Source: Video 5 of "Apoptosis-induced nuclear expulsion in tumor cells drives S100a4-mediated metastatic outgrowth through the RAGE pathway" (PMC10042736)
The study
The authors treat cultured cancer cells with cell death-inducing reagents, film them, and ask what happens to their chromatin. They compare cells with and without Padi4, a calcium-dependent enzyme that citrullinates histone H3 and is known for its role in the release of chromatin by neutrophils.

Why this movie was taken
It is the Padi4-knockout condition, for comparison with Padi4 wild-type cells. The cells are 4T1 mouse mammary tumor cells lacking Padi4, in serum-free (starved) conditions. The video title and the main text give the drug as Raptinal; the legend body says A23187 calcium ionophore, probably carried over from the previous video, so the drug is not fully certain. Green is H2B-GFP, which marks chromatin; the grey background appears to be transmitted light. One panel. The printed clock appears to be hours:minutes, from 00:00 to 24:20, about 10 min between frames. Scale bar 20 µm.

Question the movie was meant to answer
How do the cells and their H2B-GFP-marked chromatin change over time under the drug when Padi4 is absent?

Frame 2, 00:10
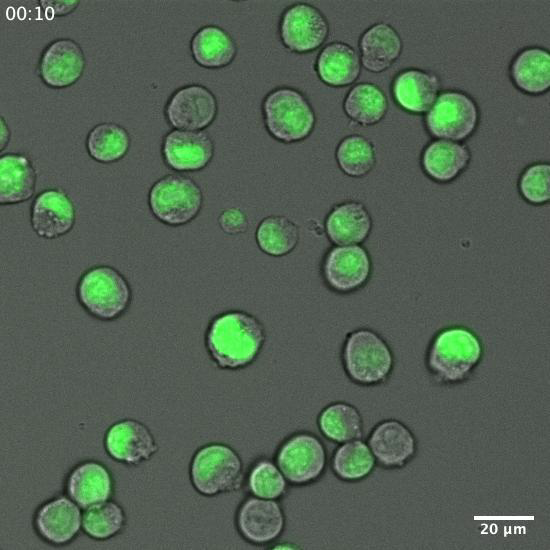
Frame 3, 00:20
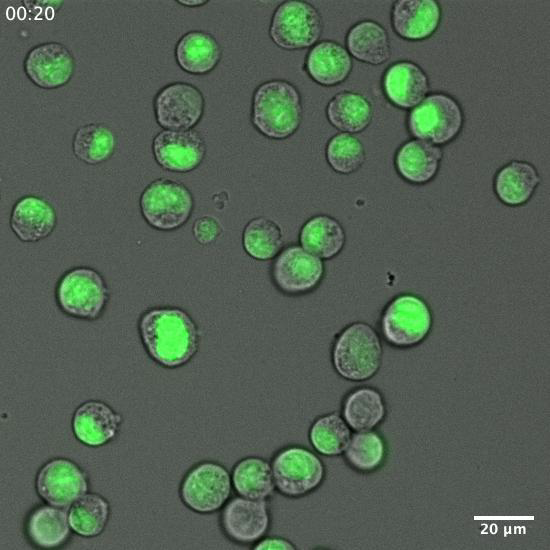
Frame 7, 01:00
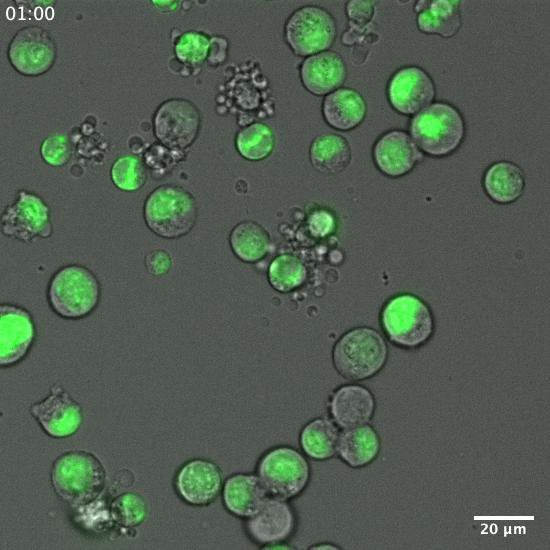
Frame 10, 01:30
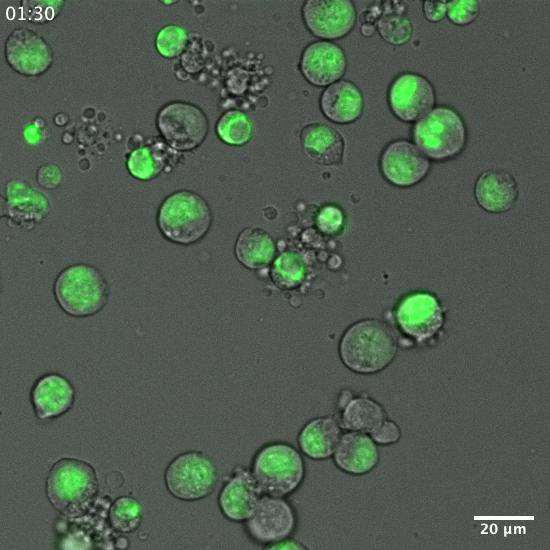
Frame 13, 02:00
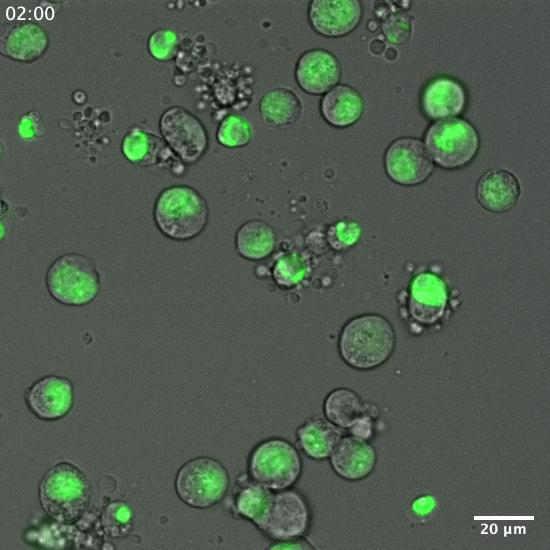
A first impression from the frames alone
Early death sorts the nucleus away from the cytoplasm almost as in enucleation, instead of distributing chromatin among fragments. Frames: between 00:20 and 01:00 several cells become one smooth, round body holding nearly all visible H2B-GFP beside a cluster of nearly unlabelled vesicles. The sorting is one-sided and takes only one or two frames. Established: classical apoptosis often divides nuclear fragments among apoptotic bodies. The notes report that the wild-type movie shows H2B-GFP entering many vesicles. Inference: in addition to limiting decondensation, losing Padi4 might keep the nucleus mechanically whole, so contraction ejects it as a unit. This is a different hypothesis from failed chromatin release and predicts an early difference in lamina breakage.

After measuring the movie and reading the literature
Dying cells push the nucleus to one side
Seven dying Padi4-lacking tumor cells in one movie split within about 20 minutes into a chromatin-filled ball beside chromatin-poor bubbles, but 6 to 9 of 20 dying cells that still have Padi4 did the same, so losing Padi4 is not needed for it.

The proposed cause could not be tested here: there is no lamin label, inhibitor, DNA stain, rescue or second knockout clone in these movies. What can be tested is whether the picture is real and whether it needs Padi4 loss.

It is real. In the Padi4-knockout Raptinal movie, cells intact at 00:20 bleb at 00:30 and by 00:40-00:50 are one smooth green body beside grey vesicles. Seven of nine clear dying cells did so by 01:10; one edge cell has chromatin spread widely and one has two pieces. Five vesicle clusters held 0-0.7% of the nuclear signal, against 17% in a visibly scattered wild-type cell. Compression could hide a few percent.

It does not need Padi4 loss. In the wild-type Raptinal movie 6-9 of 20 dying cells sort in the same way at the same time, and source Fig. 1e prints such a wild-type cell, with nuclear fragmentation in both genotypes.

Some measurements lean the other way. Sorting is commoner in the knockout, and two of five sorted wild-type cells had vesicles with 3.6-5.1% of the nuclear signal, above every knockout value. But the genotype difference depends on scoring: p runs from 0.01 to about 0.13, some by hand arithmetic, and the lowest values counted an unclear knockout cell as sorted. There is one movie per genotype, unequal brightness and fewer knockout deaths.

The navitoclax pair gives no support. Knockout nuclei break up, with 36% v 26% of objects in two or more pieces at frame 8, 33% v 39% at frame 12 and 38% v 34% at frame 16, and no solidity difference after frame 1. The very irregular share was lower in knockout at frames 12 and 16 and higher at 24. Vesicles cannot be seen in those movies.

Nor is it clearly enucleation. Of four sorted knockout cells followed, two took the cluster back, one perhaps did, and one cluster stayed apart.

The best account, with its mechanism inferred, is ordinary apoptotic blebbing in round cells with an off-centre nucleus. The nearest opened paper shows H2B-GFP kept out of apoptotic vesicles in monocytes; DNA-poor bodies and the role of contraction are also published. What remains is a possible Raptinal-specific effect of Padi4 on how often it happens. Extended Data Fig. 3 and the supplements stayed unopened when the calls ran out.

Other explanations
1. Padi4 loss keeps the nucleus whole, so fewer chromatin-bearing vesicles form (about 0.07). For: the Raptinal imbalance and lower vesicle GFP in KO. Against: KO nuclei fragment with navitoclax and in Fig. 1e; sorting occurs in WT. Lamin breakage, its key prediction, was not testable.
2. Clone, dose or batch difference explains the imbalance (about 0.5). For: fewer deaths in KO at 01:10, different brightness. Untested: no replicate clones.
3. Detection floor hides a little chromatin in KO vesicles. Cannot be excluded for a few percent; unlikely for the 17% seen in a scattered WT cell.
4. True enucleation: against in two of four followed cells (re-absorbed). Not excluded in the one that stayed apart.
5. Chance: see the tests in tried_and_rejected; the imbalance is not robust.

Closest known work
Nearest: PMC4490561, passages opened. Apoptotic THP-1 monocytes make vesicles without nuclear contents; DNA, H2B-GFP and H4-GFP stay in the cell body. Same: nuclear material kept out of apoptotic vesicles. Differs: monocytes, beaded protrusions, no Padi4.
PMC5663759, passages opened: DNA-rich and DNA-poor apoptotic bodies in Jurkat cells.
PMC8508646, review, passages opened: cites ROCK inhibition blocking nuclear fragmentation and DNA entry into apoptotic bodies without changing lamin cleavage.
PMC12317086 and PMC6817590: search results only, not opened.
What is left as new: only a possible Padi4 effect on how often sorting happens under Raptinal, which is not established here.

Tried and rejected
Fisher tests run: 8/8 v 9/20 p 0.010, 8/9 v 9/20 p 0.043, 8/9 v 7/20 p 0.014. These counted the left-edge KO cell as sorted, which the frames do not support. By my hand arithmetic with 7 of 9 KO, two-sided p is about 0.13 v 9/20 and 0.04 v 6/20, and 0.04 for the raw scores 7/8 v 8/20. The difference depends on scoring and cells in one movie are not replicates.
Automatic outlines merged neighbours, so boxes were hand-drawn and not blind. Two-lobed WT cells can pass the one-piece score. Navitoclax frame 1: KO more irregular (p 0.018), opposite to the proposal, but before most breakup; no other frame differed. That measure includes cells not yet dying. A23187 movies have few cells.
Could not be run: replicate clones, lamin, ROCK or caspase-6 inhibition, DNA stain, rescue.

